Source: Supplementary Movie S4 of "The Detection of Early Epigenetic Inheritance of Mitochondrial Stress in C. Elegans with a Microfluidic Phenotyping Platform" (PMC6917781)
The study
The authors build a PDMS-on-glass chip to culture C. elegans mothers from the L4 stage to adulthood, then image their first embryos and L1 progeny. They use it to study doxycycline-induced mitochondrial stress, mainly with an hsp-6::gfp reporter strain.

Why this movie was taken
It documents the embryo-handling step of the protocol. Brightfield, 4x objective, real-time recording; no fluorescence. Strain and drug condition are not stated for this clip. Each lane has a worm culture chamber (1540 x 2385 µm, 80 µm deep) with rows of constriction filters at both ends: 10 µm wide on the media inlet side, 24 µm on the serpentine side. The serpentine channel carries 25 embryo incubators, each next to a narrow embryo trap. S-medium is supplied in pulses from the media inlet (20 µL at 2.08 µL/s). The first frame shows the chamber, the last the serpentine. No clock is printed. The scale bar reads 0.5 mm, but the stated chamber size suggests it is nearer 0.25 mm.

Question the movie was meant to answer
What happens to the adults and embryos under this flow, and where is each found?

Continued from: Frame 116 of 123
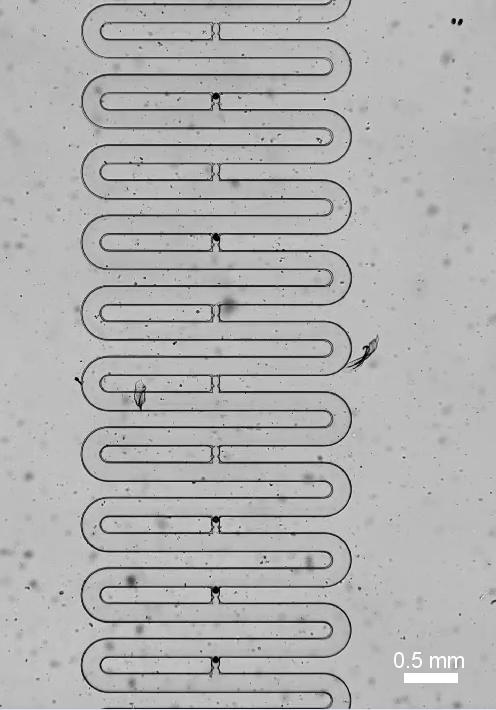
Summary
About a dozen *C. elegans*, mostly adults, share a chamber with their shelled embryos. The embryos cannot move themselves, so swimming bodies or medium must carry them. No clock is printed, so times are frame numbers. From frames 1 to about 40, body-wall bending stirs the embryos without net transport. The large central clump survives repeated contact. The smaller one slips along its worm from head tip to tail and comes free at frame 35, so it clung only loosely to the cuticle. From about frame 41 worms and embryos drift together toward the serpentine-side filter, and by frame 47 flow dominates. From frame 48 embryos pass through the slots at different moments, probably as their flexible shells yield; one pair shares a slot and leaves together (frames 55–58), and five slots empty between frames 63 and 64. The adults, too broad to follow, pile up still bending, and both clumps lodge largely whole. By frame 65 the first five serpentine sites hold one embryo each. A tenth-site embryo waits at its trap mouth at frames 78–80, before the sixth site fills at frame 83. Embryos slip from trap mouth into incubator after a variable delay. At frame 116 the tenth and twelfth sites are occupied, but the seventh to ninth and eleventh are empty.

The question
The movie answers the question partly. It shows clearly that flow gathers the adults against the serpentine-side filter, where even inserted heads fail to lead a trunk through (frames 47–64). Embryos pass the filter, singly or as one pair, and are found one per site in the serpentine (frames 48–64, 73, 105). At frame 116 they sit in the incubators at the far end of their traps, and no adult is seen there. Filling is not in order: more embryos leave the filter than the first sites hold, and the tenth site was occupied before the sixth. Three embryos in slots and both clumps remain behind when the view moves on. Their fate, and whether every adult stayed behind, is not shown. No single embryo was followed from chamber to trap. The fifth and sixth were certainly captured during the clip, while the first four, the tenth and the twelfth were already present when first seen. Viability cannot be judged.

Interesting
Clumped embryos may be under-sampled. They hold together against worms and remain largely whole at the filter (frames 38, 53, 56, 64), so loading favours loose embryos. The retention is clear; a bias in mother, age or stage is a guess. Staging and genotyping trapped and retained embryos would test it.

Embryos yield at different moments, both in slots (frames 48–64) and in traps, where the sixth crosses about eight frames after arriving and the fifth after more than thirty (frames 65–98). Shell stiffness, developmental stage, orientation or local pressure could explain this. The variation is clear, the cause unknown. Staged embryos pushed at measured pressure would separate these, and squeezed versus unsqueezed *hsp-6::gfp* embryos would show whether deformation itself alters the stress reporter or hatching.

Several adults drift tail-first with heads upstream (frames 49–53). Orientation to flow is reported for swimming *C. elegans*, but several of these worms already faced the inlet before the flow began (frames 40–44) and two heads later swing sideways (frame 56), so my confidence is low. Tracking isolated live, paralysed and mechanosensory-mutant worms through flow reversals would distinguish active steering from passive alignment, starting posture or crowding.

